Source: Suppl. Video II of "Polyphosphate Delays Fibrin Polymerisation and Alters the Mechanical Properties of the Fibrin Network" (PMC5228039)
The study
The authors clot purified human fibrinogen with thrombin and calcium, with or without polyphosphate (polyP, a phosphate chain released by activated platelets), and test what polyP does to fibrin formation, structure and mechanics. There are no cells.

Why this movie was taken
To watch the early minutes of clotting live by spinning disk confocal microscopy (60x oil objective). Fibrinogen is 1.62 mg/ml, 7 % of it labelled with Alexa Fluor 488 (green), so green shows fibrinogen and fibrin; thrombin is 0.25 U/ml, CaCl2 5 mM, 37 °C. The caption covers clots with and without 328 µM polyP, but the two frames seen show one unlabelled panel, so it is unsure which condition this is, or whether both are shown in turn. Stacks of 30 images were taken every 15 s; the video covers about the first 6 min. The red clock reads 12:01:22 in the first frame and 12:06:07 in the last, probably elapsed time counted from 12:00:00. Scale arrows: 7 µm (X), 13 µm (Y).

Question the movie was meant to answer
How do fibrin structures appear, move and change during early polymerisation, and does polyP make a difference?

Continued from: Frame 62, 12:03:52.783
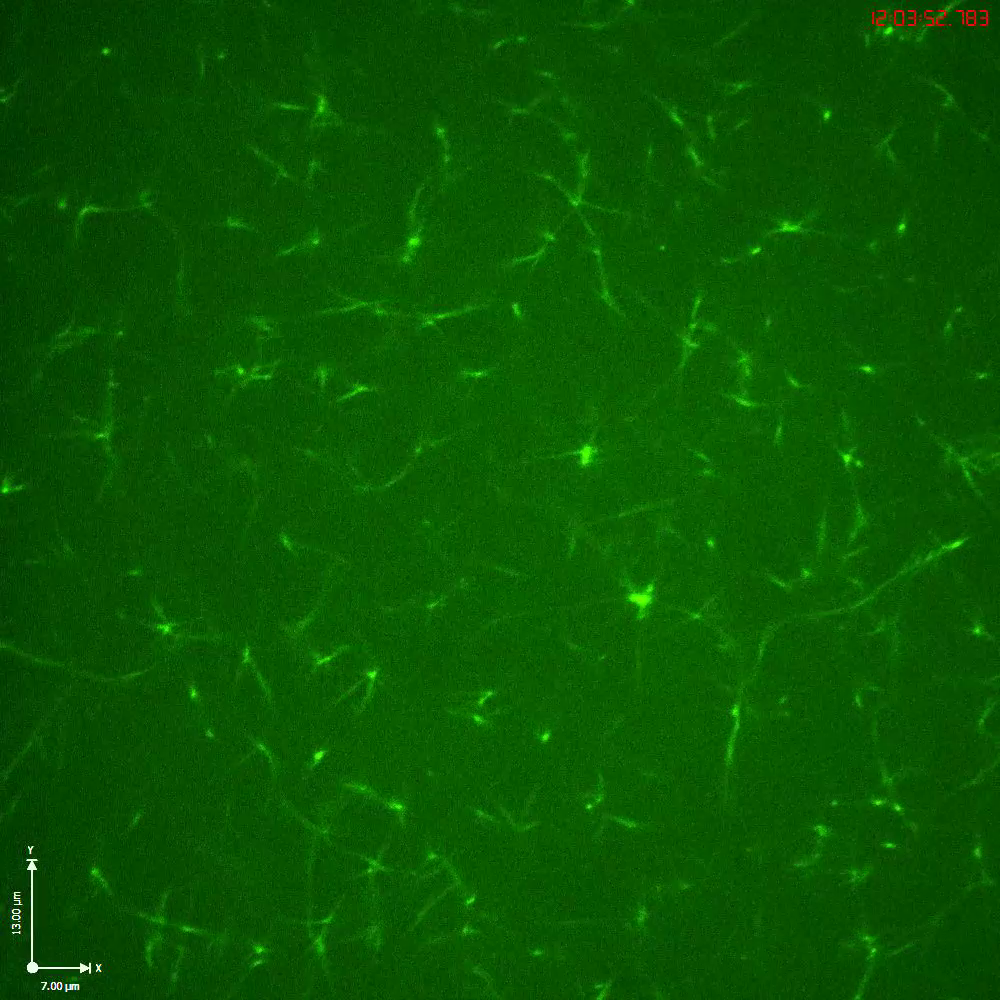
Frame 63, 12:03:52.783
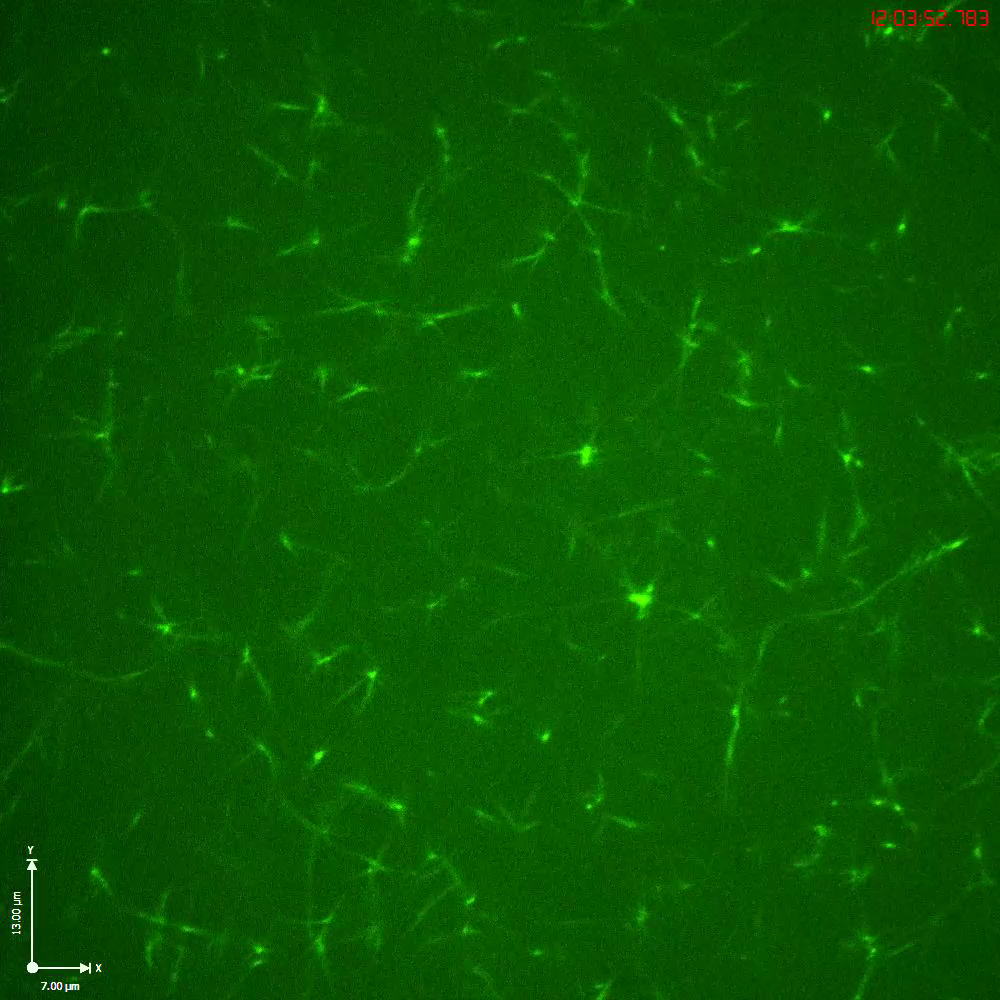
The clock has not advanced, and every fibre, cluster and fork sits exactly where it was, so this is almost certainly the same time point shown again, not a second observation of the clot. Even the faintest arms match, and the shared drift of a few tenths of a micrometre seen over the last 15 s is absent. The stillness therefore cannot be read as the fibrin gel stiffening or as assembly pausing. Thrombin and fibrin were presumably still at work between real time points, but this frame holds no information about that.

The previous reading stands: separate-looking fibres and nodes probably held by finer, unresolved strands, with plenty of dispersed protein still around them. Whether polyP is present remains undetermined.

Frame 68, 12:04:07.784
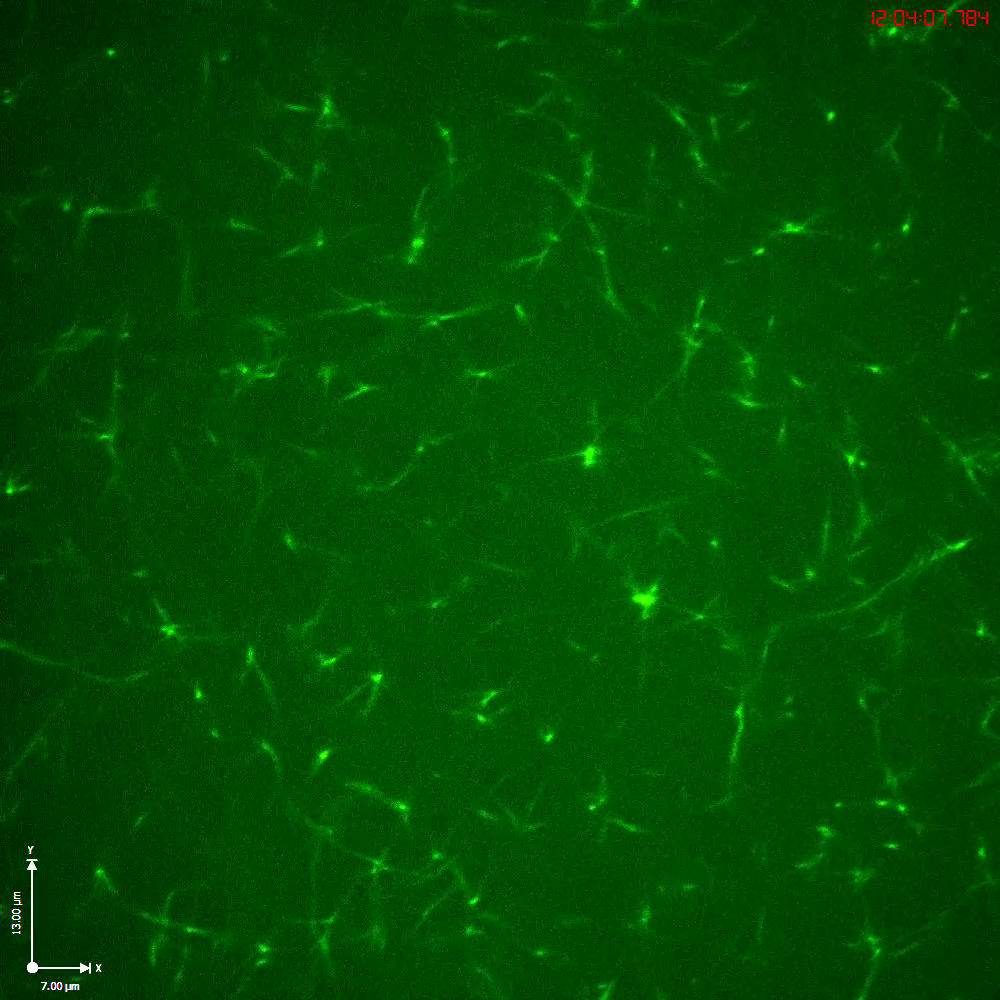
Fibrin seems to be reinforcing its existing framework, with few clearly new aggregates. Near the lower left, a node has gained a thin strand of about 7 µm to a neighbouring fibre, and its link toward the fibre on its other side is clearer. The compact cluster near the centre has a more distinct side arm of about 6 µm, and the star-shaped node above it shows its arms more sharply. The strand curving away from the L-shaped fibre's fork remains in place. Protofibrils are probably packing onto thin strands already there, although better contrast than at the last time point makes every arm easier to see.

Pieces kept their spacing and moved together by only about 0.3–0.6 µm, again in the reversed direction, as expected of a connected gel drifting or being carried back.

The haze has returned from its brief brightening to slightly below its level at 12:03:37. The drop since 12:03:52 is therefore the end of a display change, not a burst of assembly. PolyP's presence stays undetermined.

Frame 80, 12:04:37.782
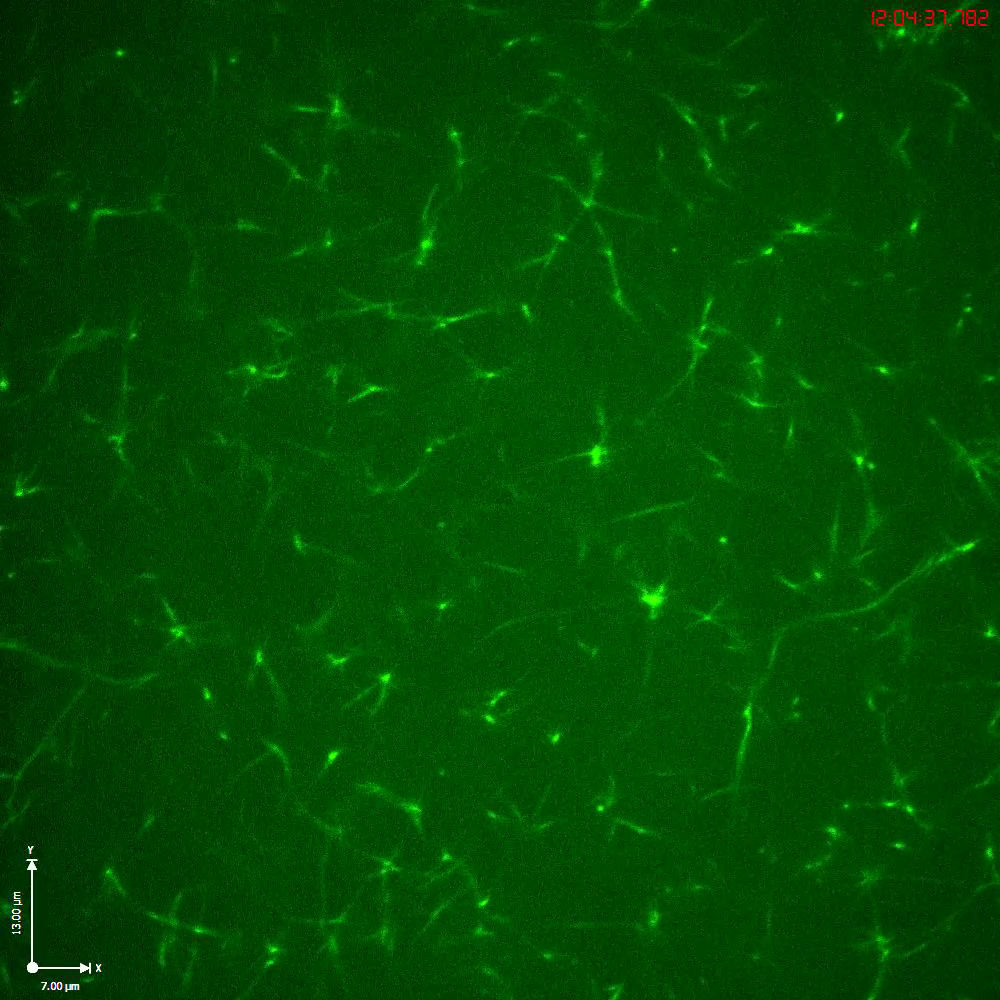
Fibrin keeps joining up its framework: more links between existing pieces become visible, and few obviously new aggregates appear. Above the centre, a thin strand roughly 8 µm long now connects a node on a horizontal fibre to a short fibre below it. Near the left edge, a faint diagonal strand has become nearly continuous for about 17 µm and now approaches the long curved fibre. The curved strand from the L-shaped fibre's fork has also brightened a little. Protofibrils are probably packing sideways onto fine strands until these can be seen, as earlier links suggested. The label in visible fibrin rose by just under a tenth in these 30 s, slower than in the first minutes.

Not every change is growth: the link from the brightest cluster to the small node beside it has become harder to follow, which a small change of focal depth could explain.

Fibres and clusters kept their spacing and shifted together by about 1 µm, at a steady rate across the 30 s. A connected gel drifting with its chamber or the stage explains this well, but gives no measure of stiffening. Haze persists; polyP's presence stays undetermined.

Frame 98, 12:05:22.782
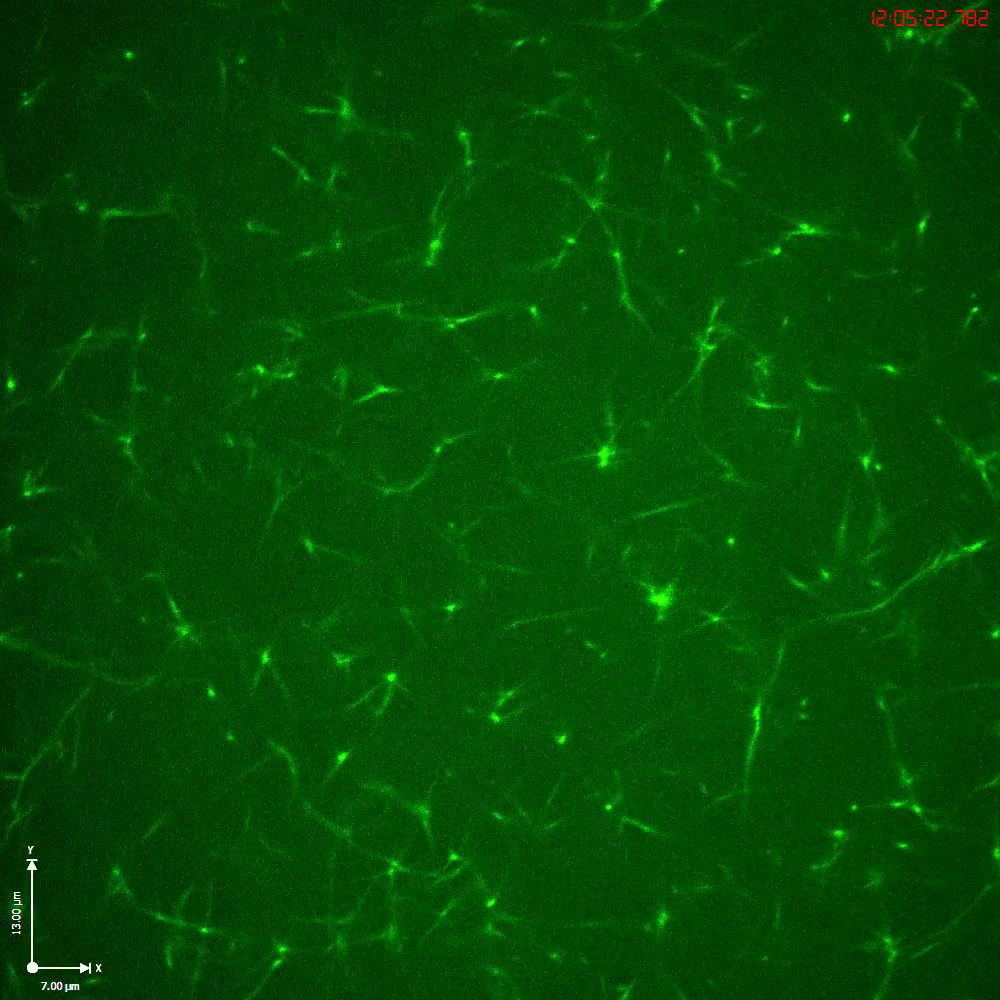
Fibrin keeps knitting finer strands into its framework. A thin strand about 10 µm long now runs down from the forked node right of centre to a short fibre that has itself roughly doubled in visible length. Near the bottom, a faint fibre runs almost continuously for about 18 µm to a bright spot, and the far right end of the long bent fibre now carries short side spurs. Protofibrils probably added to fine links and along existing fibres, since few clearly new aggregates appear.

That same fibre has lost the stretch at its bend, probably because it left the focal plane or was two strands overlapping at different depths, so single links remain weak evidence.

Pieces kept their spacing and moved together by about 0.5–1.2 µm, mostly between 12:04:52 and 12:05:07. So uneven a pace suggests a small chamber or stage movement carrying a connected gel, not steady flow. Haze persists, and polyP's presence stays undetermined.

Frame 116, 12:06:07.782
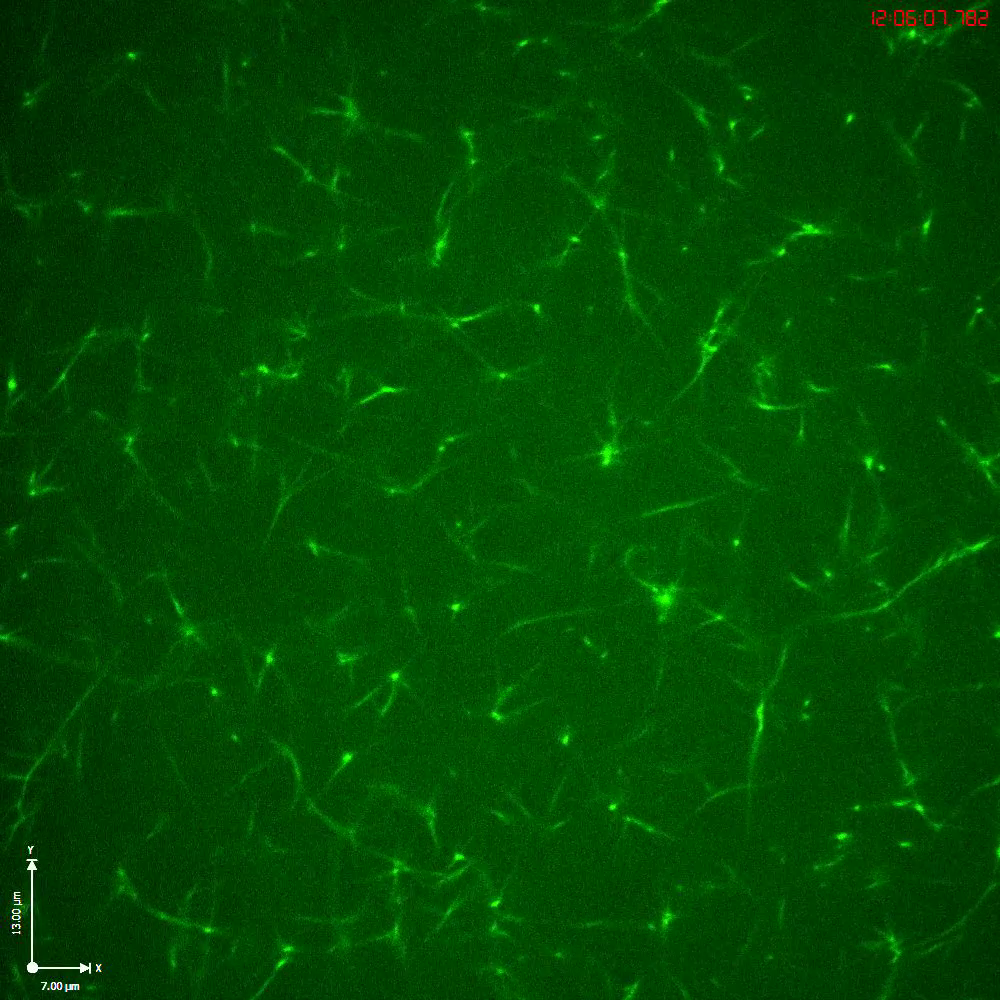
Visible fibrin growth has nearly levelled off as the recording ends. The label gathered in fibres and clusters rose by only about 2 % over these 45 s, after roughly 8 % in the 45 s before, and hardly any compact pieces were added or lost. The framework is therefore largely fixed at the scale seen here. Thrombin or available monomer may be running short for visible thickening, or monomer may be joining strands too fine to resolve; bleaching of the label could also hide some growth.

Some local reinforcement continues. The bright cluster right of centre now carries a hooked arm about 7 µm long, which sharpened progressively and takes in a strand that was nearly separate before. Protofibrils probably packed onto a thin strand already there. The bend in the long fibre remains faint, probably because it lies near the edge of the focal depth.

Pieces kept their spacing and moved together by only about 0.3–0.6 µm in total, and more slowly than before. After about six minutes, the persistent haze suggests much protein remains unresolved or unassembled. Clustered nodes persist among sparse fibres, but without an identified control they cannot show what polyP does.

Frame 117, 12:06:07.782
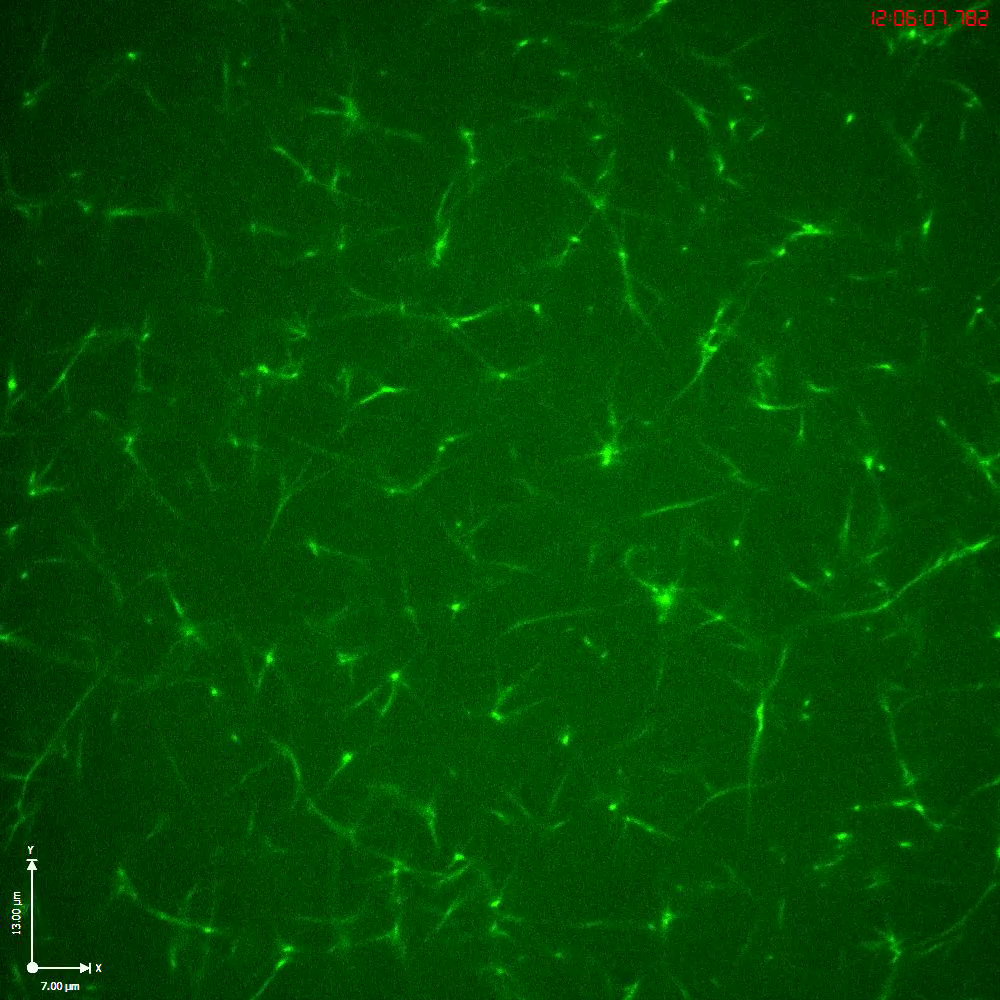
The fibrin gel shows no new behaviour here: the clock has not advanced, and every fibre, node and faint arm matches, including the hooked arm on the bright cluster and the weak bend in the long fibre. This is almost certainly the last time point held on screen, so the stillness is not evidence that assembly has finished or that the gel has set firmly.

The last real observation therefore stands. Fibrin forms separate-looking fibres and clustered nodes that keep their spacing, probably held by finer protofibril strands, with much labelled protein still dispersed or unresolved around them. Visible fibrin had almost stopped increasing over the last minute, although one arm was still sharpening, so whether thickening and branching continued after recording stopped is unknown. The frames followed so far show one clot on a continuous clock with no identified comparison, so they describe early fibrin assembly but cannot say whether polyP changes it.

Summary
Thrombin clips fibrinopeptides from fibrinogen, and the resulting fibrin monomers assemble half-staggered into protofibrils that lengthen, pack sideways and branch (known from other work, PMC11705221). At 12:01:22 labelled protein was mostly dispersed haze with scattered specks. By 12:02:07, separate fibres of about 10 µm and a few compact clusters had formed, and the label in visible aggregates had risen about ninefold.

Up to 12:02:07 most pieces could not be recognised from one time point to the next, as expected of a liquid. From 12:02:22, pieces moved together while keeping their shape, probably because unresolved protofibrils linked them into a weak mesh. Their shifts per 15 s fell from about 4-7 µm to 0.8-1.5 µm by 12:03:07. This fits gelation, but fading flow or stage drift would look similar.

Through 12:06:07, clusters and forks kept nearly the same spacing while arms and thin links became visible between them, and hardly any new compact aggregates appeared. Fibrin probably packed onto fine strands already in place, though focal-depth changes caused some gains and losses. Visible fibrin roughly doubled between 12:02:07 and 12:02:52, grew more slowly after that, and nearly levelled off from about 12:05:07. The haze declined by only about 10 %, which bleaching could also cause, so much protein probably remained unassembled or unresolved. The brighter haze at 12:03:52 is a display change, and the repeated clocks at 12:03:52 and 12:06:07 are held images.

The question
The movie answers this partly. It shows how fibrin appears and changes: specks (12:01:22) become separate fibres and clusters (12:02:07-12:02:37), which then move as one framework and gain arms and links (12:03:07-12:05:07), with little further visible gain by 12:06:07. Whether that shared motion marks gelation is less certain, because drift contributes.

It does not show whether polyP makes a difference. I saw one clot on one continuous clock, with no condition label and no comparison. The paper's companion video of a clot with labelled polyP shows many bright knots with radiating fibres, and polyP signal concentrated in knots. Compact clusters with arms here might suit a polyP clot, but that video offered no polyP-free clot to compare, so the likeness cannot identify the condition. In other work with thrombin and purified fibrinogen, polyP sped up clotting (PMC9037942). Deciding needs the paired clot, imaged and displayed identically.

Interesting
1. The framework reversed direction. Clusters and specks across the field shifted nearly 5 µm one way from 12:02:37 to 12:03:37, then about 3 µm back by 12:06:07, ever more slowly near the end. The outward motion differed from piece to piece, while the return was almost rigid. This could be elastic recoil of a young gel, but stage or chamber movement is more likely because the return was so even. Beads fixed to the coverslip, with free beads in the clot, would separate these.

2. Compact clusters lasted as nodes and gained arms. The brightest, already compact at 12:01:52, carried several arms by 12:03:37 and a hooked one by 12:06:07. They may nucleate fibres or trap passing ones (moderate confidence in the persistence, low in the mechanism). Filtering the fibrinogen, omitting thrombin, and adding labelled polyP would test their origin.

3. A hidden mesh may precede visible fibres, since links appeared between pieces already moving together (moderate confidence). Microrheology alongside super-resolution imaging or timed-fixation electron microscopy could test whether gelation comes first.

